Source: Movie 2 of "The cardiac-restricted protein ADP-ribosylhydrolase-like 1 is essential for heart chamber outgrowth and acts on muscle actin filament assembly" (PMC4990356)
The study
The authors examine what Adprhl1, a member of the ADP-ribosylhydrolase protein family, does in the embryonic frog heart, by knocking it down with splice-blocking morpholinos and by over-expressing it from transgenes.

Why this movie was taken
To look at cytosolic calcium in a knockdown heart. A stage 42 tadpole was co-injected at the four-cell stage, into both dorsal blastomeres, with 20 ng Adprhl1-e2i2MO morpholino and 800 pg RNA for R-GECO1, a red fluorescent calcium indicator that is brighter when calcium rises. Single panel, ventral view of the cardiac ventricle, anterior to the left. The outflow tract lies to the left; the inflow region is immediately right of the ventricle and more dorsal, so it appears fainter. Greyscale images were false-coloured (GEM lookup table), so colour shows intensity. Captured at 20 frames per second for 10 s, played back at 5 fps. No scale bar or clock is visible. A control heart is shown in a separate movie.

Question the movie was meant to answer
Does the calcium signal in this heart change over time, and if so where and in what pattern, and does the heart tissue move?

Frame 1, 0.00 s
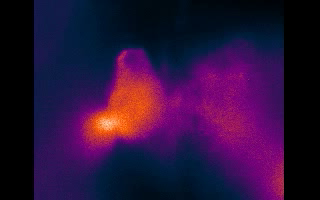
This is the heart of a stage 42 tadpole, a working tube of sinus venosus, atria, single ventricle and outflow tract. In a normal frog heart, pacemaker cells at the inflow end fire and the action potential spreads from myocyte to myocyte through gap junctions. In each cell, calcium enters through L-type channels, the sarcoplasmic reticulum may add more, and calcium binding to troponin lets the myofibrils shorten; pumps and exchangers then clear it. R-GECO1 reports this cytosolic calcium, while wall movement reports contraction. Recording both in an Adprhl1 knockdown tests whether a defect lies in excitation and calcium handling or further downstream, in the contractile machinery.

At this moment the ventricle is a narrow, tapering chamber with moderate R-GECO1 signal through its body, little at its tip apart from a rim along the anterior wall, and a strong peak where it joins the outflow tract. The inflow region is fainter, at least partly because it lies deeper. The peak could be a calcium wave now reaching the outflow end, but R-GECO1 brightness also rises with tissue thickness and uneven inheritance of the injected RNA. One frame cannot separate these, or show whether the wall moves; changes at fixed places will.

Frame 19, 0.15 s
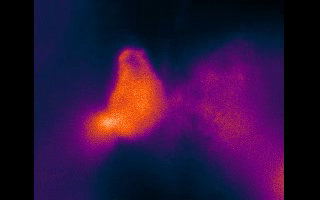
The ventricle is starting a new calcium transient while the outflow tract is still clearing what is probably the previous one. R-GECO1 signal falls at the ventricle-outflow junction and slightly in the inflow region. The ventricle, after dimming slightly in its lower body, brightens first toward its tip and upper walls, then across the body by 0.15 s. These opposite changes rule out a uniform lamp or exposure shift and show that part of the outflow peak seen earlier was calcium, already declining. Channel entry, perhaps with sarcoplasmic reticulum release, probably now outpaces removal in ventricular myocytes. The order fits excitation passing from inflow to ventricle with the outflow tract activated last, but no inflow upstroke has been seen.

The ventricular outline barely moves, apart from slight changes at the tip and lower margin, while calcium rises across most of the chamber. Excitation therefore reaches this knockdown ventricle, but contraction can lag calcium, so absent shortening cannot yet be claimed.

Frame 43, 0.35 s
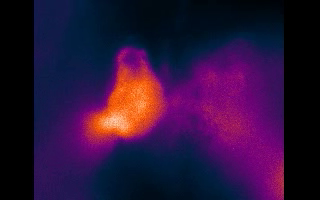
The calcium transient is travelling through the ventricle toward the outflow tract, with recovery following the same route. R-GECO1 signal is already falling at the tip by about 0.22 s, while it climbs in the mid-body, most strongly on the inflow-facing side, and in the lower ventricle beside the outflow junction. The body peaks around 0.25-0.28 s and then dims from the tip downward, but the junction stays bright at 0.35 s. This ordered rise and fall supports the tip-to-outflow sequence and suggests cell-to-cell conduction. The decline shows that calcium removal works too, presumably by sarcoplasmic reticulum pumps and sodium-calcium exchange.

The chamber outline shifts only marginally throughout, with no clear inward squeeze even as calcium passes its peak in the body. Delay alone now explains this less well, so calcium seems poorly coupled to shortening, probably because myofibrils are missing or disorganised. A transient too small to activate them remains possible, since R-GECO1 is uncalibrated here.

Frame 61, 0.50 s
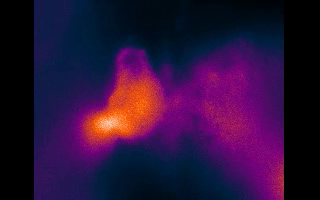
The outflow tract is now the last part of the heart still raising its calcium, while the ventricle behind it recovers. R-GECO1 falls through the ventricular body from the tip downward, and its inflow-facing side stays brighter longest. The peak shifts from the lower ventricle across the junction into the outflow tract, where the signal climbs from about 0.30 s and is near its maximum at 0.50 s. In Xenopus tadpoles the base of the outflow tract expresses Tbx2 (PMC3439475), a repressor of the fast-conducting chamber programme, so slow conduction probably explains the lag here. The pattern again resembles the opening frame, supporting the idea that the signal seen then was the tail of an earlier beat; a new ventricular upstroke would confirm it.

The ventricular outline stays almost fixed through this decline, so a delayed contraction is now unlikely and calcium appears to cycle without effective shortening. On the inflow side, a small strip beside the upper ventricle brightens first, from about 0.35 s, and the diffuse tissue deep to the ventricle starts to follow by 0.45-0.50 s. This could be inflow and atrial muscle entering the next beat, although movement in deep, blurred tissue may contribute.

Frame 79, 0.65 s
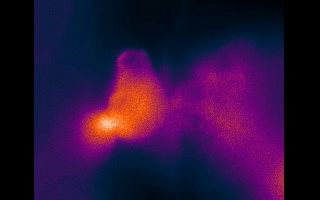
The next beat is beginning at the inflow side and at the ventricular tip, while the rest of the ventricle still lowers its calcium. R-GECO1 dims gradually through the ventricular body, most clearly in its upper part. The outflow tract reaches its maximum near 0.55 s and has only just begun to fall. Deep to the ventricle, on its inflow side, a faint diffuse signal climbs to a peak around 0.60 s and then eases. It rises while the ventricle in front of it is falling, so it is not scattered ventricular light; it probably reports the calcium transient of the atria. At 0.65 s the anterior wall of the tip is just brightening again, the first sign of a new ventricular upstroke, which fits excitation passing from atria to ventricle after a delay.

The ventricular tip shifts slightly toward the body and flattens between about 0.55 and 0.60 s, just as the presumed atrial signal peaks. The rest of the ventricular wall hardly moves. Because the shift comes while ventricular calcium is low, and is confined to the tip, it is probably passive, perhaps a tug from contracting atria. Weak, late shortening at the tip is less likely but not excluded.

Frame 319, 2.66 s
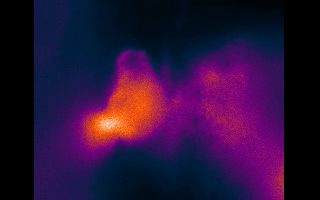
The ventricle is cycling calcium repeatedly, with new transients now confirming the sequence proposed earlier. R-GECO1 rises first in the anterior wall near the tip (2.07-2.15 s), climbs through the body by 2.33 s, peaks in the body near 2.36-2.41 s, then falls from the tip while the outflow tract stays high. The rise is faster than the decay, as expected if channel entry and any store release are brief and removal is slower. One cycle takes roughly 0.70 s, about 86 per minute, giving three tip upstrokes in this interval. Each follows the faint rise in tissue deep to the inflow side by about 0.2 s, as atria-to-ventricle pacing would predict. The tip lies toward the tadpole's left, and the authors describe a left-to-right wave in the sibling control, like the posterior-to-anterior wave of a looping heart tube. Tip-first activation therefore fits the normal direction.

The ventricle again fails to squeeze around its calcium peak. Its tip flattens only late in the cycle, as before, which supports a beat-locked tug, perhaps atrial. Repeated transients without effective shortening still point downstream, to the myofibrils. Separately, a small patch of deep tissue well posterior to the ventricle brightens steadily without following the beat, perhaps a slow calcium rise in non-cardiac cells.

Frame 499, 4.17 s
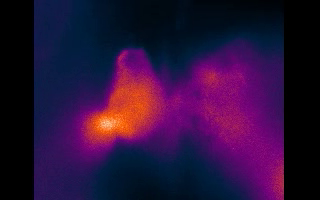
The knockdown heart is holding a steady calcium rhythm. Each ventricular transient starts before the outflow tract has finished the last: at 4.17 s the anterior tip wall is rising again while the body still declines. The same tip upstroke appeared at 3.49 s, giving a cycle near 0.70 s and about two beats since 2.66 s. Between these upstrokes, R-GECO1 spreads down the walls, peaks in the body and lower ventricle around 3.72-3.77 s, then fades from the tip while the outflow tract stays high. Similar timing, route and recovered level suggest that pacing, conduction and calcium removal are not running down.

The muscle lights as a rim around a dim centre at the tip, which is probably lumen or thinner wall. The tip rounds out as its calcium rises and flattens late in recovery, the reverse of calcium-driven shortening, which favours a passive, perhaps atrial, tug. The main chamber wall still barely moves, so the likeliest fault remains in the myofibrils. The patch of deep tissue posterior to the heart goes on brightening, with no step at any heartbeat.

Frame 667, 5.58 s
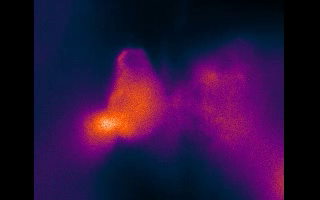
The knockdown heart repeats the same calcium cycle without visible fatigue. Two more beats have passed, with tip upstrokes at about 4.88 and 5.58 s, so the period remains near 0.70 s and R-GECO1 returns to a similar level between beats. The tip is already recovering at 5.15 s, when calcium peaks in the inflow-facing mid-body and lower ventricle. The outflow tract then holds its signal until the next ventricular upstroke, which suggests a reproducible conduction path. R-GECO1 loses calcium with a half-time near 0.12 s in solution (PMC3586699), so the gradual decay may overstate removal time, though this does not by itself explain the outflow lag.

A strip of tissue on the inflow side of the ventricle peaks near 5.33 s, and the diffuse signal behind the ventricle passes half its rise at about 5.36 s. The tip then flattens near 5.49 s and the next ventricular upstroke begins. That order fits an atrial calcium transient and contraction, with the atria pulling on the ventricle before exciting it, although the tissue is too blurred to outline the chambers. The main ventricular wall still shows no effective squeeze, so excitation persists without useful shortening; disrupted myofibrils remain the likely cause, not directly seen here. The slow signal in the patch posterior to the heart peaks around 5 s.

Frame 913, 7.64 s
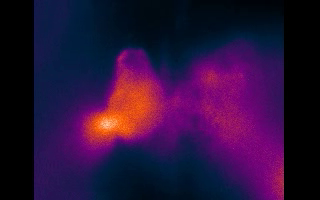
The knockdown ventricle has completed three more calcium cycles without changing state: tip upstrokes at about 6.96 and 7.65 s keep the period near 0.70 s, and R-GECO1 recovers to almost the 5.58 s level. The pacemaker, conduction and calcium removal are thus stable so far. From the tip walls at 7.04 s, the transient fills the body by 7.13 s, peaks there near 7.21 s and has made the outflow junction bright by 7.30 s, while the tip recovers. The junction, where ventricle and outflow tract overlap, dims only briefly, near 7.04 s. The outflow tract itself pulses smoothly, lowest near 7.14 s and highest near 7.49 s, almost opposite to the ventricle. Its high resting signal probably comes partly from thickness or indicator dose.

The ventricular walls do not pull inward at the calcium peak. Faint inflow-side tissue brightens near 7.44 s and the tip flattens by 7.55 s, again fitting an atrial beat that tugs the ventricle. In zebrafish lacking cardiac troponin T, calcium transients likewise continue in a heart that cannot contract (PMC11118826). A similar myofibril failure is probable here: ventricles given this morpholino show severely disrupted myofibrils without sarcomere striations (PMC7390403).

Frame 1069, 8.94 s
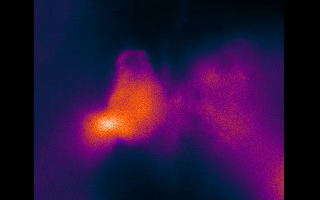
The knockdown heart has completed another full calcium cycle and is late in the next, with the ventricle recovering again. The anterior tip wall rises at 8.35 s, about 0.7 s after the upstroke near 7.65 s, and R-GECO1 in the body returns to much the same level at that phase, so rhythm and calcium removal remain stable.

The calcium upstroke sweeps the ventricle in order but at uneven pace. It takes about 0.13 s to pass from the tip walls to the mid-body, yet the mid-body and the lower ventricle beside the outflow tract rise within about one frame of each other and peak almost together near 8.61 s. Conduction is probably slower in the narrow tip than in the body, although muscle deeper in the chamber may carry excitation unseen. The outflow tract follows last, reaching half its rise about 0.35 s after the tip, and again stays high while the ventricle clears.

The main wall does not squeeze at this peak. The tip is flattened at 8.27 and 8.94 s, in late recovery, again favouring a passive tug. Excitation without effective ventricular shortening persists, and myofibril failure remains the likeliest explanation.

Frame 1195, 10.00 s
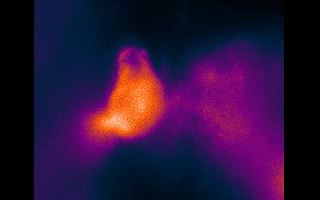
The knockdown heart ends the recording still excitable, with the ventricle back at a calcium peak at 10.00 s, about 0.70 s after the matching peak near 9.30 s. R-GECO1 falls gradually through the body until about 9.8 s, while the anterior tip wall is already rising by 9.75 s. The body then refills abruptly by 9.92 s. The presumed atrial signal on the inflow side passed half its rise at 9.52 s, about 0.2 s before the tip upstroke, so the ventricle is still answering its inflow in sequence. The outflow tract falls between about 9.66 and 9.95 s, as the ventricle starts its next beat.

Calcium thus cycled about 86 times per minute for ten seconds with no visible rundown. The main ventricular wall never squeezed at its peaks; only the tip flattened clearly, around 9.66 s, when ventricular calcium was low. The sibling control ventricle, at about 96 beats per minute, shortens by nearly a fifth from left to right, whereas the knockdown length changes by 2-3%. Pacing, conduction and calcium removal persist without effective contraction, so the fault probably lies at the myofibrils. Whether the transient is of normal size needs a calibrated indicator, and the myofibril defect needs direct staining of sarcomeres.

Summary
The knockdown heart is electrically active, but its ventricle does not pump visibly. Ventricular myocytes raise and clear cytosolic calcium in every beat, presumably through channel entry, possible store release, and removal by pumps and exchangers. R-GECO1 peaks in the body near 0.28 s and at 10.00 s, and the kymograph shows about 15 evenly spaced transients, one every 0.70 s (about 86 per minute), without visible rundown.

Within a beat, a faint signal deep to the inflow side, probably the atria, rises about 0.2 s before the ventricle. The tip walls follow (for example 8.35 s), and the inflow-facing mid-body and lower ventricle peak almost together (8.61 s). The tip recovers first, and the outflow tract peaks last, as near 0.55 and 2.61 s. Pacing, conduction and removal therefore persist. The main wall never squeezes inward at a calcium peak; only the tip clearly shifts, late in recovery. The fault probably lies downstream of calcium, most likely in myofibrils, which this movie does not show. Later work reports disrupted myofibrils without striations in such ventricles, with calcium propagation unaffected (PMC7390403).

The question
The movie clearly shows that calcium changes over time. It rises and falls rhythmically across the ventricle, with the tip leading, the body following and the outflow tract lagging; compare the recovering ventricle at 2.66 s with the filled one at 10.00 s. The tip lies toward the tadpole's left, so the wave runs in the left-to-right direction its authors describe for the sibling control.

On movement, the main ventricular wall stays nearly still, while the tip edge dips once per beat (about 0.6 s, 9.66 s) and faint inflow tissue shifts. Ventricular length changes by only 2-3% per beat, against nearly a fifth in the control. The heart is therefore not motionless, but it lacks an effective squeeze. The cause of the contraction failure is only indirectly addressed, and transient size cannot be compared between the uncalibrated hearts.

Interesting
The upstroke takes about 0.13 s to cross from the tip to the mid-body, then reaches the lower ventricle within about a frame. Conduction may be slower in the narrow tip, or deep muscle may carry excitation unseen. The order is well supported, the explanation uncertain. Voltage imaging with light-sheet depth, in control and knockdown hearts, would test it.

The outflow tract pulses almost opposite to the ventricle, on a high resting signal. Its myocytes may conduct and remove calcium slowly, while indicator dose and thickness may add steady signal. The lag is certain, the cause is not. A ratiometric indicator, or R-GECO1 with a co-injected reference fluorophore, would separate these.

The tip flattens once per beat as its calcium is low, when the presumed atrial signal peaks, and rounds out as calcium rises. Atrial contraction or blood displacement may deform a slack wall. The timing is reliable; the atrial source is a moderate-confidence guess. Imaging before and after selectively stopping the atria would test it.

A small patch of deep tissue posterior to the ventricle brightens to about 5 s and then fades, independent of the heartbeat. It may be a slow calcium rise in non-cardiac cells; its identity is unknown.

